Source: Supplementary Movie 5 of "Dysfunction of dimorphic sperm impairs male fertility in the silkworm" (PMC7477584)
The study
Silkworm males make two kinds of sperm, eupyrene (with a nucleus) and apyrene (without one). The authors use CRISPR/Cas9 to disrupt either of two genes, BmSxl or BmPnldc1 (which encodes an enzyme that trims piRNA precursors), and examine sperm in the testis, in the male ducts and in the female tract after mating.

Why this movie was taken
It shows sperm from the spermatheca, the female sperm-storage organ, of wild-type females mated with ∆BmPnldc1 mutant males. Companion movies show the spermatheca after mating with wild-type males, and the bursa copulatrix, the organ that first receives the sperm. Single panel, greyscale; it looks like transmitted light, with no fluorescent marker or colour code given. Scale bar 100 µm. Frame interval, total duration and time after mating are not stated for this movie, and there is no printed clock.

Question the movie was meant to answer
What sperm are present in the spermatheca after mating with a ∆BmPnldc1 male, what do they look like, and do they move?

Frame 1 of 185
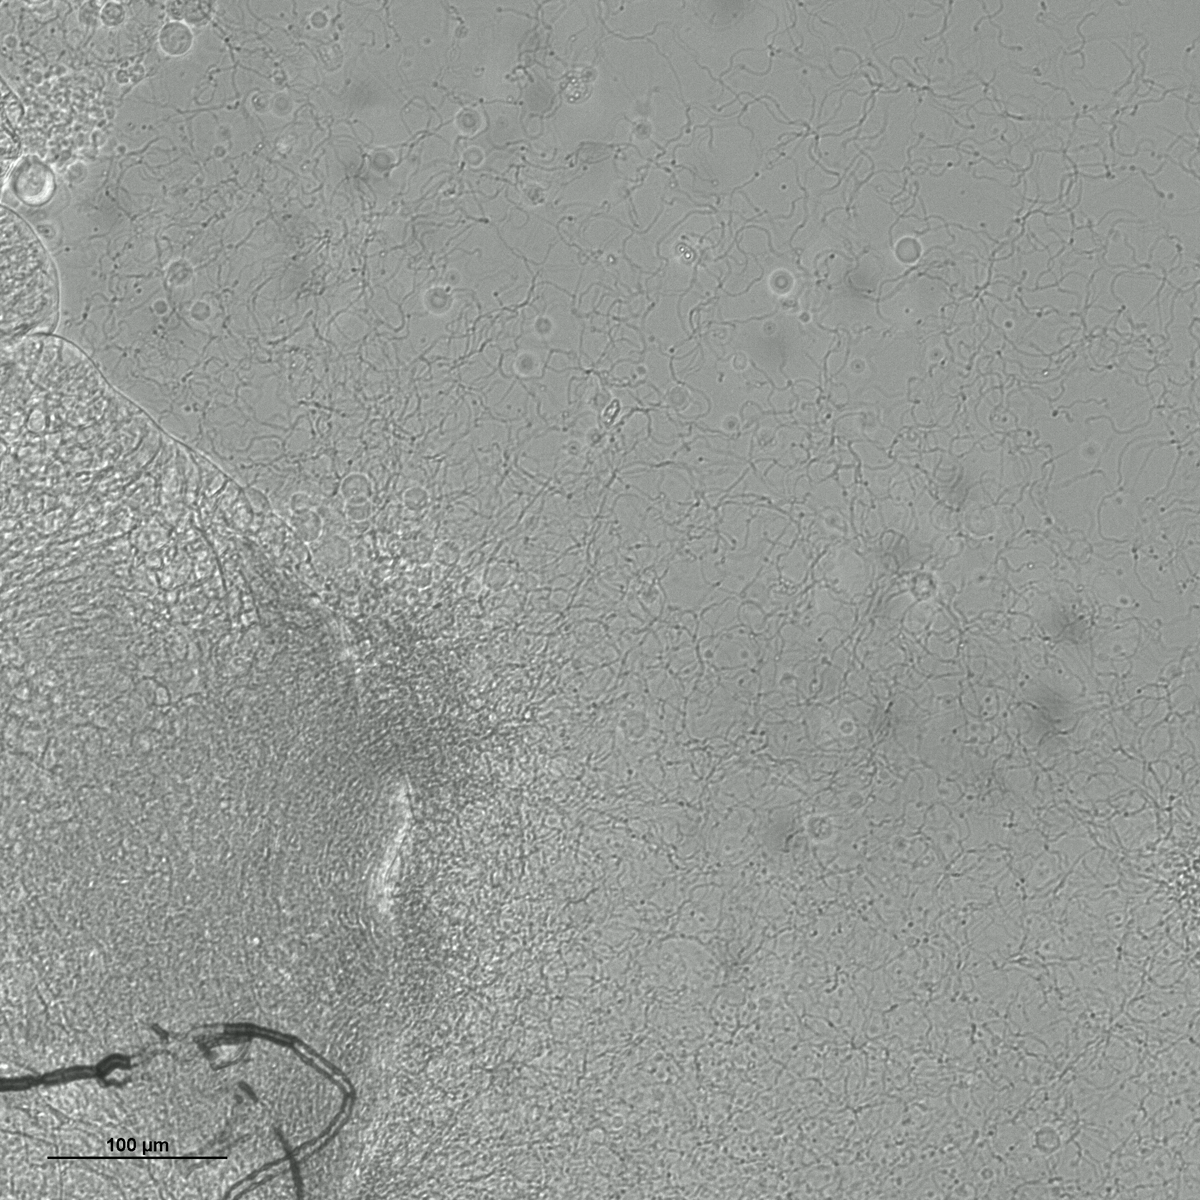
The spermatheca, opened here, has released a large store of thread-like sperm, so sperm from the ∆BmPnldc1 male have evidently reached the female's storage organ. The organ wall and its lobed tissue, served by dark, branching tubes that are probably tracheae, lie beside a dense mass of filaments. These thin out into the surrounding fluid as single, thin, kinked threads tens of micrometres long or more, with no ordered bundles and no long, smoothly sweeping arcs. Small dark dots on many threads could be sperm ends, residual cytoplasm or tight bends; the round bodies among them are probably detached cells or droplets.

In silkworms, males ejaculate into the bursa copulatrix, and sperm then travel through the female ducts to the spermatheca. From other work, apyrene sperm separate soon after leaving the testis, eupyrene sperm stay bundled until they reach the female, and apyrene sperm are thought to help them migrate; loss of BmPnldc1 disrupts eupyrene sperm and keeps their bundles from leaving the testis (PMC8970482). Mostly or only apyrene sperm are therefore expected here. Without a DNA stain, this frame cannot show whether these threads carry nuclei. It also cannot show movement: their wavy shapes would suit beating or limp flagella equally well.

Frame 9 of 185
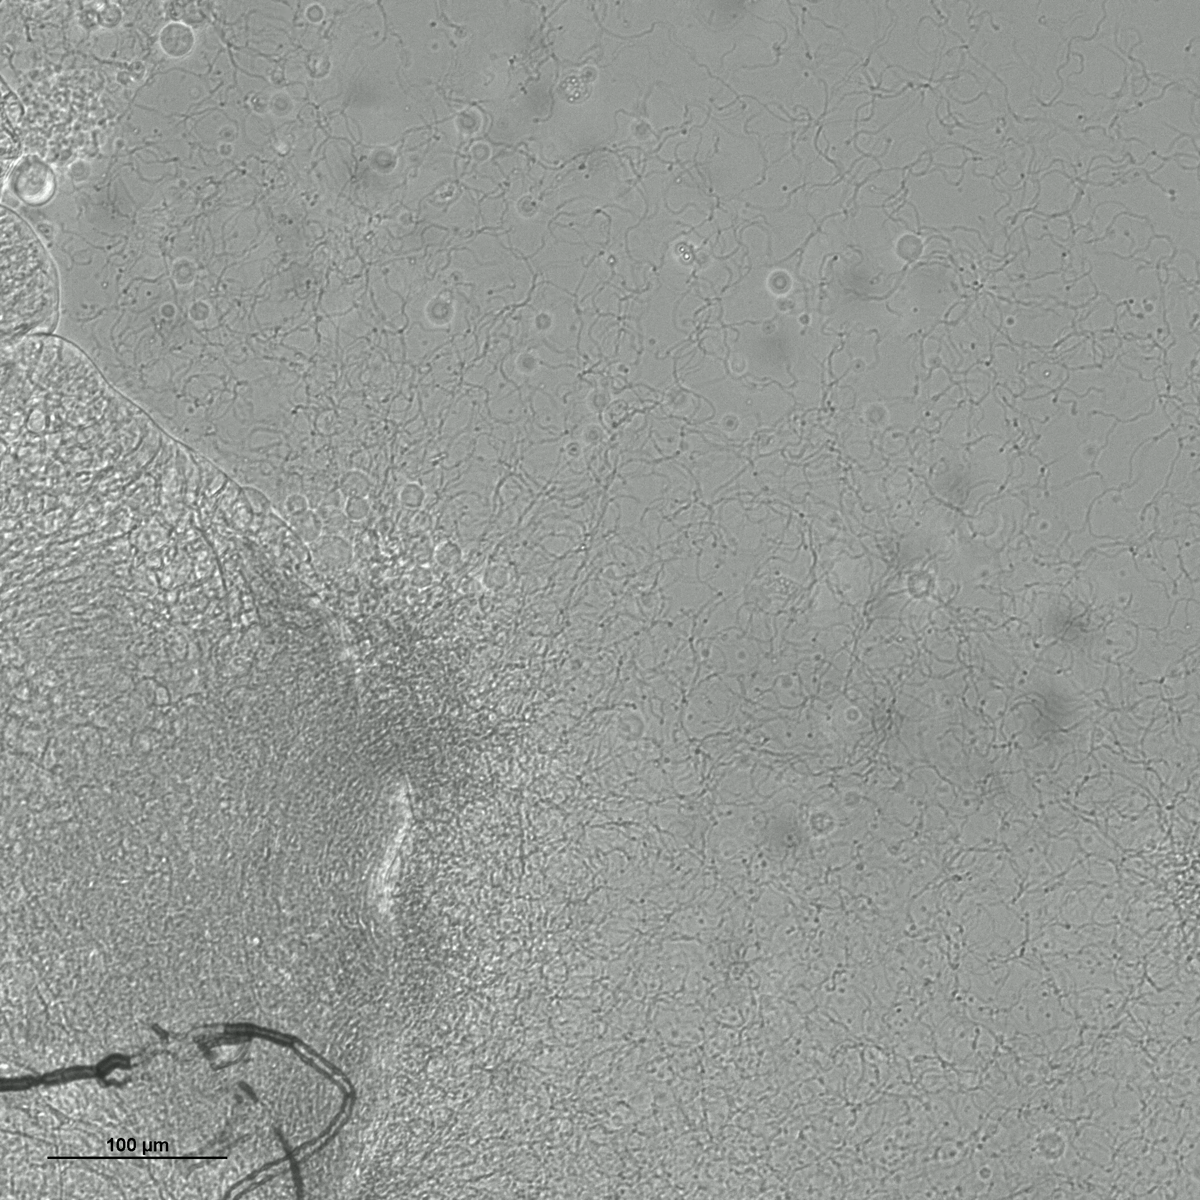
The sperm are alive and bending: between these frames many free threads take up new curves and crossings, while the spermathecal wall and tracheae stay put and most round bodies shift by only a few micrometres. Bulk flow would carry threads and neighbouring bodies along together, and Brownian motion would hardly reshape filaments this long, so the flagella are probably beating, driven by axonemal dynein and ATP. This weakens the limp-flagella alternative left open earlier, at least for many of the sperm.

In the first few frames threads are redrawn from one image to the next; the unchanged images that follow are repeats in the recording, not pauses in beating, and with the frame interval unknown none of this gives a beat frequency. The sperm show little collective progress: the dense mass keeps its edge, and some tangles persist in place, probably because crowded flagella snag one another or stick to the glass. Loss of BmPnldc1 has therefore not abolished movement in the sperm that reached storage, although movement alone does not identify them as apyrene or eupyrene.

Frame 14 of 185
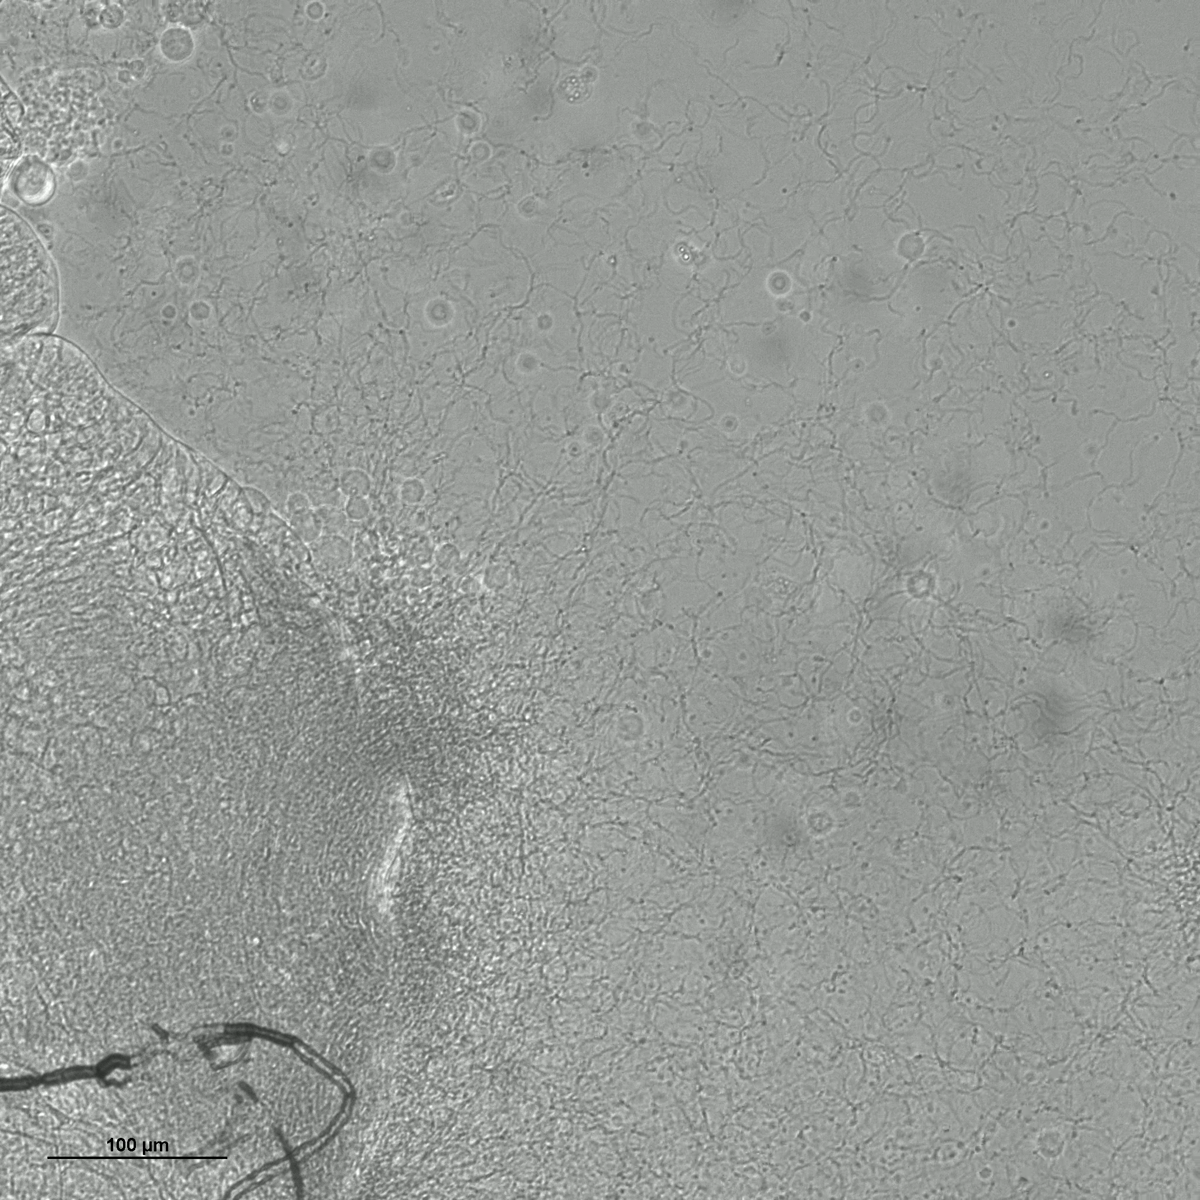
The sperm keep bending in place without travelling far. Many free flagella have taken new paths, yet several small knots, including a star-shaped one well away from the organ, hold their position while the threads around them rearrange. This fits flagella that are caught at a point, by one another or by the glass, so that the beat bends the free length rather than carrying the cell forward.

Activity is uneven: some isolated threads far from the spermatheca keep nearly the same curves. They could be stuck, briefly quiescent or immotile, and their type cannot be told from this. Round bodies beside moving threads shift by at most about 3 µm, which again argues against bulk flow.

The dense mass and the organ wall are unchanged.

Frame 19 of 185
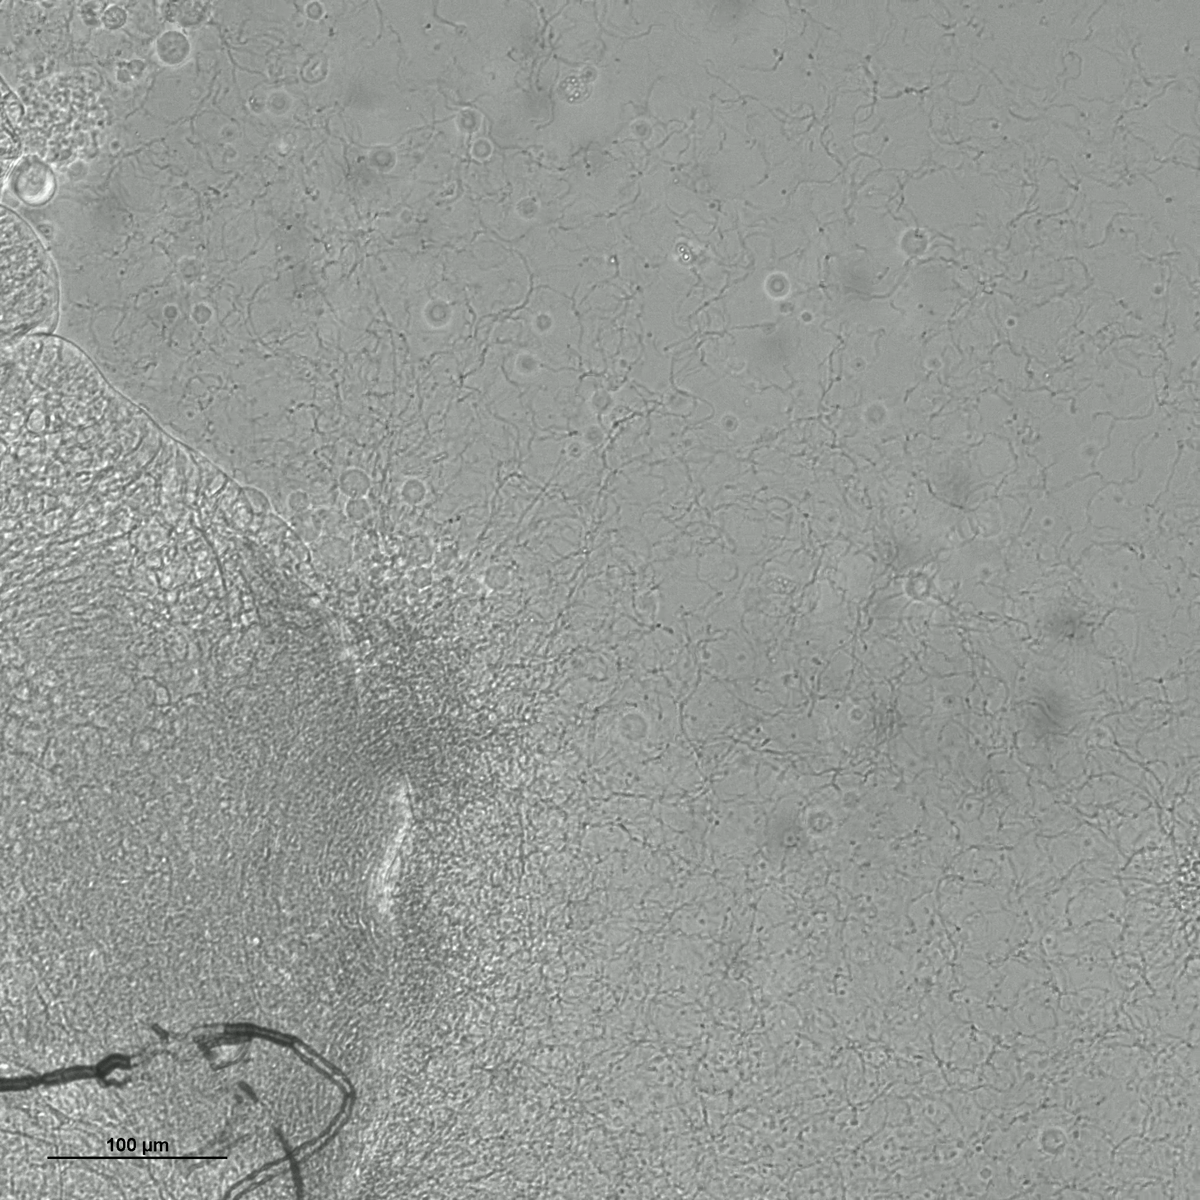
The sperm keep beating without dispersing: free flagella outside the spermatheca again adopt new curves, while the larger strands and tangles they belong to stay recognisable. The star-shaped knot holds its position as the threads around it shift, and a clump far from the organ shows a somewhat different fan of radiating filaments. This supports the idea that flagella are held at crossings or on the glass, so that dynein-driven bending goes into reshaping the free segments rather than moving the cell. Most round bodies move less than 3 µm, and not all in the same direction, which fits local stirring or diffusion better than a current.

The reshaping comes in steps separated by nearly unchanged images, probably repeats, so these pauses should not be read as sperm resting. The spermathecal wall is unchanged. So is the fine texture of the dense mass, although free flagella only tens of micrometres away are redrawn: sperm packed there are probably held nearly still by crowding, or are hidden behind stationary tissue. Nothing here separates apyrene from eupyrene sperm.

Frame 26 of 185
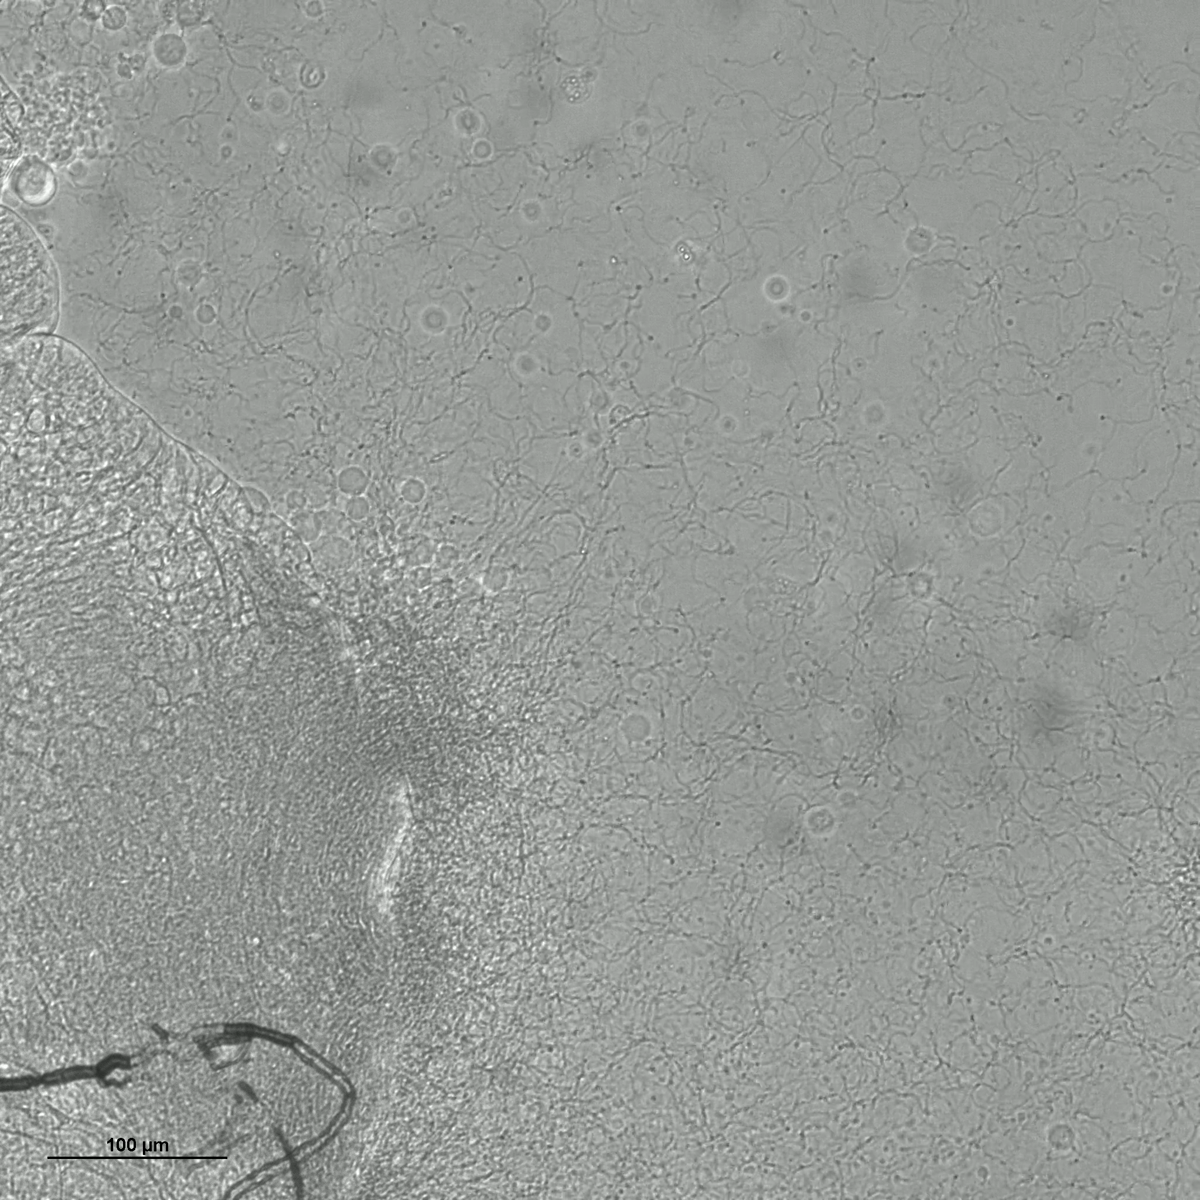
The sperm keep up their in-place bending, so their flagella evidently still have energy to beat. The clearest case is a strand of several flagella running from the dense mass toward the open fluid: its path survives past a grainy round cell about 10 µm across, now in sharper focus, yet the flagella beside that cell are redrawn and a curved thread nearby is gone from its former place. Flagella probably snag one another there, so that force goes into reshaping their free lengths. The strand looks loose and irregular, so it is more likely a tangle than an intact eupyrene bundle, though only a nuclear stain would settle that.

Some round bodies now shift by up to about 5 µm, a little more than before, several of them away from the organ but others toward it or hardly at all. That suggests local stirring, perhaps with weak drift, and cannot account for the changed flagellar curves. The spermathecal wall and the edge of the dense mass hold still, with no sign of sperm spreading outward.

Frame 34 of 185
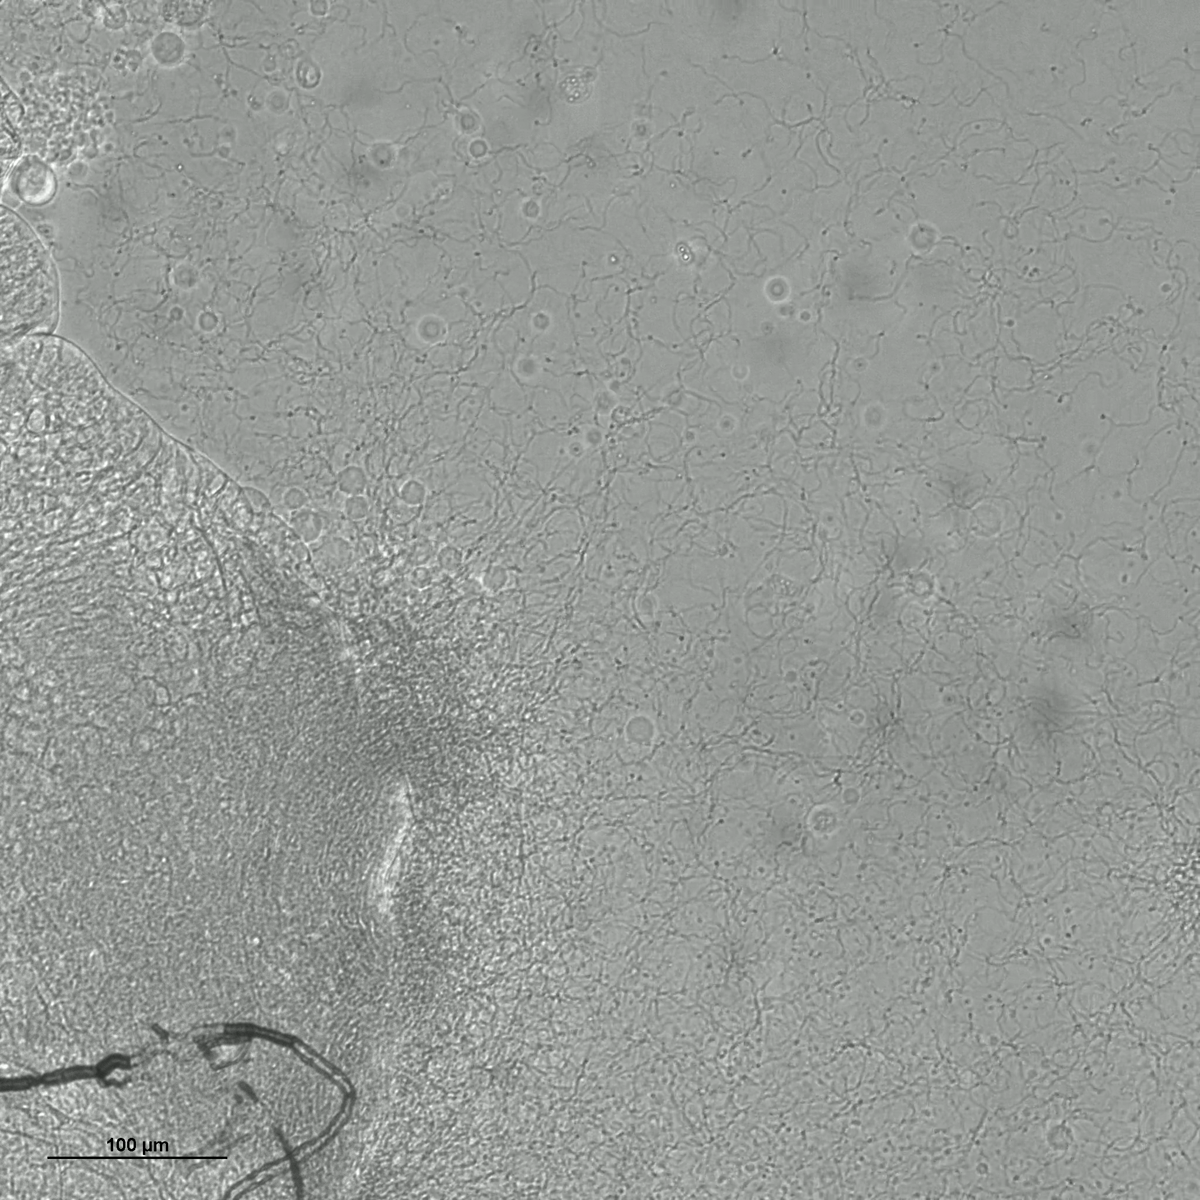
The sperm are still beating, and their motion is now undoing some of the contacts between them. Beside the grainy round cell in the open fluid beyond the dense mass, the short, dark strand of several flagella thins and splays into separate threads, while the cell itself stays in place. Flagella that had lain side by side have probably slid or bent apart, which favours reversible snagging over a cemented bundle; a slight shift in focus could add to the fading but would not redraw the paths.

The stirring is local. One round body near the organ moves 5-6 µm toward it while a neighbour some 50 µm away barely moves, and bodies farther out shift a few micrometres in other directions. Nearby beating flagella probably push these bodies, though weak, uneven flow remains possible. The star-shaped knot and the dense mass stay in place, so the sperm still show no net migration. Whether they are apyrene or eupyrene remains unresolved.

